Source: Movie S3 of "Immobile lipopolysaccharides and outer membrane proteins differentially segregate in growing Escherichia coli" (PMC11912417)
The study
The authors label LPS and the porin OmpF on live E. coli and use microscopy and microfluidics to study how both are arranged and incorporated in the outer membrane.

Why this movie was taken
It accompanies Movie S2, which tracks labelled LPS in the same field, and is meant to make cell elongation and division easier to follow. Cells are a non-motile flhD-deletion derivative of E. coli AB1157, LPS pulse-labelled with KDO-azide and Alexa Fluor 488, then loaded into a Mother Machine: narrow growth channels (1.2 × 1.2 × 25 µm), closed at one end and open to a channel of flowing fresh M9-glucose medium, at 37 °C. Single greyscale panel with a row of channels. The caption says epifluorescence, but the frames look like transmitted light, so do not read brightness as LPS signal. Frames every 10 min; no clock or scale bar printed. The methods mention possible drift between time points.

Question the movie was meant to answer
How do cells in the growth channels elongate and divide over time, and does this depend on their position in the channel?

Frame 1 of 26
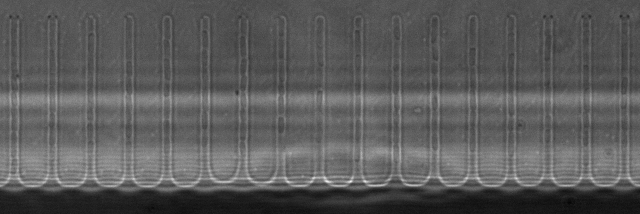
Each growth channel holds a small lineage of rod-shaped *E. coli*, confined in single file and fed by glucose medium diffusing in from the flow channel at its open mouth. From other work, the rods lengthen by inserting peptidoglycan along the side wall, with new LPS delivered to the outer membrane by the Lpt bridge, and then FtsZ-directed septation makes two new poles. These cells lack flagella because flhD is deleted, so sustained movement toward the mouth should mainly reflect growth pushing neighbours along, although flow or drift could also shift them. A cell held at the closed end would keep its old pole there through successive divisions. The LPS pulse marks old outer membrane, which growth should dilute, and this movie supplies the elongation and division record for that. It also tests whether cells deep in a channel, farther from fresh medium, grow as well as those near the mouth.

The channels start already packed. The companion LPS movie shows the same channels in focus at this time: about seven to nine short rods, each near 3 µm, lie end to end from the closed end and fill 19–23 µm of each 25 µm channel, with only occasional small gaps. Here defocus picks out just some of them as dark rods, so the broken look is not sparse loading. Cells this short may not yet be growing fast, but one frame cannot show that.

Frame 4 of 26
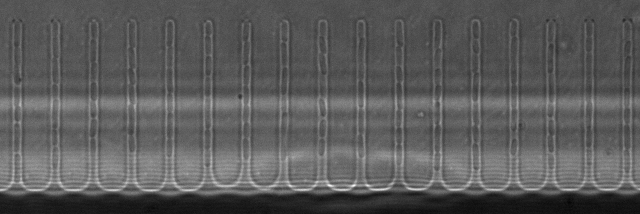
The cells are elongating slowly and, as far as I can follow them, not yet dividing. Where a file keeps its end cell, its leading end moves outward only enough for about 12% more length in these 30 minutes, a doubling time near three hours and slower than usual for M9-glucose at 37 °C. In the files I followed, the same inner cell boundaries persist and simply spread apart, with no new septum between them. Such a delay would fit cells recovering from labelling and loading, or from a slow-growing state, which is a guess; in another mother-machine study, stationary-phase cells given fresh medium took 0.5–2 h to regain their growth rate [PMC5938360].

The clearer rods with rounded ends that appear along the row are sharper focus, not new cells: in one central channel, the three short rods now visible nearly end to end were already there at the start.

Eleven of the 17 files lose an end cell during this interval. That makes a file's leading end suddenly sit deeper while the rods behind it hold position or edge forward, so the retreat is outflow, probably by the flowing medium, and not the file sliding back.

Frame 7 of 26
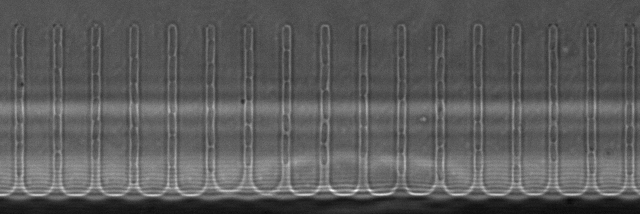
The cells are speeding up but still elongating without dividing. Retained files gain about 18% in length over these 30 minutes, equivalent to doubling in roughly two hours, and typical rods have grown from about 3 µm to 3.5 µm. In the files I could follow, the boundaries between inner rods move apart and no new one appears between them, so growth has resumed before septation. From other work, that order is expected when small cells must first regain a division size.

In a central file, the end nearest the mouth holds steady for about 10 minutes, retreats, then advances past its starting point. The retreat is the loss of the end cell: the two rods behind it can be recognised before and after, now one place nearer the mouth. The advance that follows, about 1.6 µm, is within reach of growth summed along a file this long. The file's three rods near the mouth are not fresh products of septation either; what looked like one long body behind the end rod was two abutting cells whose boundary was unresolved here.

Boundaries deep in the channels also move outward, so the inner rods elongate too and nothing yet suggests that nutrient supply limits growth there.

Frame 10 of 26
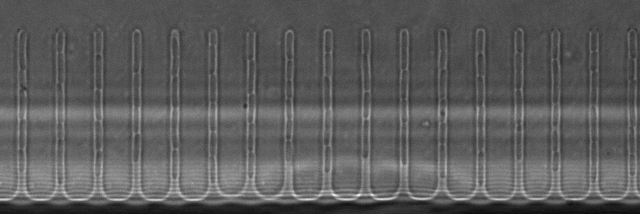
The lineages are growing outward as packed columns, and the first rods now reach division. In the last 10 minutes, cell boundaries in two neighbouring central files move toward the mouth, with the shift increasing from mid-channel to the end cell. This gradient exceeds the field's slight drift and is what wall elongation along the file should produce, since each rod is pushed by all the growth behind it. Rigid sliding would move every boundary equally. Growth is still accelerating: retained files gain about 21% in these 30 minutes, so doubling takes a little under two hours.

In the file between them, the second rod from the closed end lengthens from about 5 to 6 µm and gains a boundary near its middle, and farther along the row a closed-end rod of about 6 µm begins to show one too. FtsZ septation therefore resumes at roughly twice the length the cells had at loading, 80–90 minutes in.

That same central file's end cell nears the mouth and is gone 10 minutes later, while the rods behind it keep advancing; flow probably carried it off. Rods at the closed end, in mid-channel and nearer the mouth all lengthen, with no clear positional penalty.

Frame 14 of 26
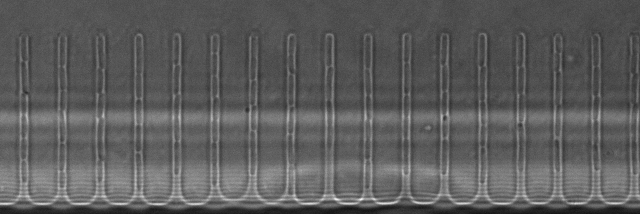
Division now spreads along the row: in more than half of the 17 files at least one rod of roughly 5–6 µm gains a boundary near its middle. In one central file this happens within the first 10 minutes to a rod about 6 µm long lying past mid-channel. Both flanking boundaries remain trackable, so sliding cannot explain it. The halves then lengthen, as expected if FtsZ constriction, placed at midcell by the Min system in other work, split the rod nearly evenly. Closed-end rods divide in several files too, so septation is not confined to cells nearer the mouth.

Growth has also quickened. Retained files gain about 46% in these 40 minutes, a doubling time near 75 minutes. In the adjacent file, boundaries move outward faster toward the mouth; one rod grows by nearly 60% without a visible septum, and the closed-end rod, also undivided, lengthens by a similar proportion. I therefore see no clear nutrient penalty at depth.

This file loses its end cell twice, about 30 minutes apart, while the cells behind keep advancing. Flow probably removes each cell pushed into the mouth, along with any old LPS it carries.

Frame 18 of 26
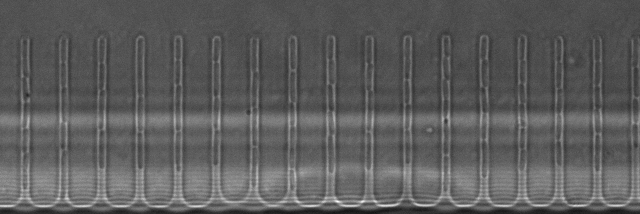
The lineages now behave as steadily growing columns that shed cells at the mouth, and rods at the closed end keep pace with the rest. In neighbouring files near the left of the row, mid-channel boundaries move about 5 µm toward the mouth over 40 minutes and outer ones 7–8 µm, so the rods between them are lengthening rather than merely sliding. Across the row, retained files gain about 50%, so doubling takes 65–70 minutes, close to the pace of the previous interval.

The closed-end rods of the second and third files each lengthen by about 55%, from roughly 5 to 8 µm, and each gains a boundary near midcell partway through. Several mid-channel rods gain 50–58% over the same time. That matches across depth and gives no sign of a nutrient gradient. A few short rods look slower: one in the first file and one in the second gain only 20–25%. On cells this short, boundary-reading error is 10–15%, so this may be real cell-to-cell variation or only noise.

Each file also loses end cells repeatedly, about once every 25 minutes. After each loss the next rod becomes the leading one, so outflow balances new cell length and the files stay near 21 µm long.

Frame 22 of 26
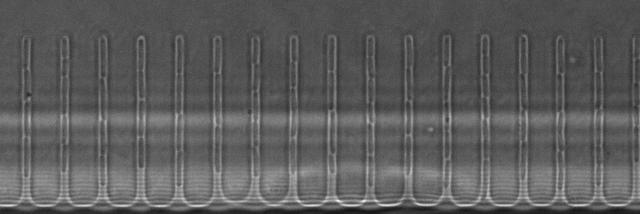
The rods are completing growth and division cycles at every depth in the channels. In the second file, a rod just behind the end cell lengthens from roughly 5.5 to 7.5 µm over 30 minutes, then gains a boundary near midcell. In the third, the corresponding rod splits 10–20 minutes earlier, perhaps slightly unevenly. Both flanking boundaries stay trackable, and the lineage keeps lengthening, which fits FtsZ septation during continued wall growth. Closed-end rods septate as well: the one in the first file early in the interval, those in the second and fourth files by its end.

Each dividing lineage adds about 55–65% in 40 minutes, and an undivided rod in the first file about 60%. The closed-end lineages of the first, second, third and fifth files add about 50–60%. Doubling therefore takes roughly 60–70 minutes at the closed end and in mid-channel alike. The second file's end cell grows at a similar rate before it is lost, so there is no clear advantage at the mouth.

In the second and third files, the end cell disappears within about 10 minutes of the new septum appearing. Files lose an end cell in more than a third of all 10-minute steps, so this could be coincidence. The outer daughter becomes the exposed cell, probably the next to be washed out, while its sister stays behind it.

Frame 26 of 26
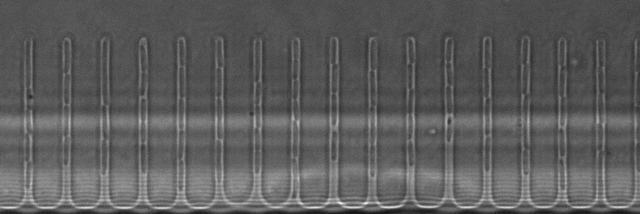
The lineages are still cycling through growth and division, and one file now gives the closed-end comparison I lacked. Third from the right of the row, four rods of about 5–6 µm at the start become five of about 4–5 µm, even though outer cells leave. The third rod from the closed end splits first, and the second splits near its middle about 10–20 minutes later. By the end, the closed-end rod also seems to have divided.

Each of the first two daughter pairs totals about 55–65% more than its parent did 40 minutes earlier, and the third rod's surviving inner daughter fits that pace. Doubling takes roughly an hour at all three depths, so nutrient depletion is not detectably slowing growth at the closed end.

Farther along the row, one file suddenly ends well short of the mouth, probably because flow took more than one outer cell. Outflow therefore balances growth only on average. The innermost lineage should persist while its outer descendants wash away, along with any old LPS they retain.

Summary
Each channel holds a single-file *E. coli* lineage in which every rod lengthens, divides across its middle and pushes the cells outside it toward the mouth. The channels start packed with rods of about 3 µm, seen clearly in the companion LPS movie of the same field. For the first 80–90 min the rods I followed elongated without dividing, and growth sped up: doubling took about 3 h in the first 30 min, 2 h by the next, and a little under 2 h by 60–90 min. The first septations, in rods of about 6 µm, came at 80–90 min and spread to most files by 130 min. From about 130 min growth was steady, doubling every 65–70 min. Each file lost an end cell roughly every 25 min, probably to the flow, so files stayed near 21 µm long while turning over. From other work, wall insertion and FtsZ drive this cycle; neither is visible here. Nor is LPS, so dilution of the labelled membrane is not measured in this movie.

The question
Cells elongate along the channel and divide near midcell, roughly hourly once past the initial delay. Displacement depends strongly on position, because outer cells carry the growth of everything behind them: in frames 13–26 it rises almost in proportion to distance from the closed end. Elongation itself shows no clear dependence. The local stretch is about 11–13% per 10 min from the closed end to about 18 µm out, and closed-end rods gain 50–60% in 40 min, like rods farther out (frames 14–26). In other work, 15–20 µm channels likewise gave growth comparable to liquid culture [PMC5938360]. What changed growth most here was time since the start, not depth. The answer is partial: 10 min sampling and boundary errors of about 0.3 µm mean a difference of up to about 15% could be missed.

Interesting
1. The cells begin short, elongate slowly, and divide only after 80–90 min, at about twice their starting length. They may be recovering from a slow-growing state or from labelling; another study reports 0.5–2 h for stationary-phase cells to regain growth [PMC5938360]. LPS dilution in the first hour would then reflect recovery rather than steady growth. Confidence in the delay is high, in its cause low. Test: load exponential and stationary cells, labelled and unlabelled, and compare.

2. A few short rods gained only 20–25% in 40 min while most gained 50–60%. This could be heritable variation or pole-age effects rather than nutrient supply. Confidence is low, given reading error. Test: segment many lineages at 1–2 min intervals and compare sisters, depth and pole age.

3. Some losses exceed one cell: one file retreated by nearly 9 µm in 10 min. Unseparated sisters may leave together, so labelled old membrane would leave in steps. In two files the end cell vanished within 10 min of its inner neighbour's septation, but a loss occurs in over a third of all 10 min steps, so that link may be chance. Confidence is low. Test: vary flow rate, image faster, and use mutants that separate slowly.

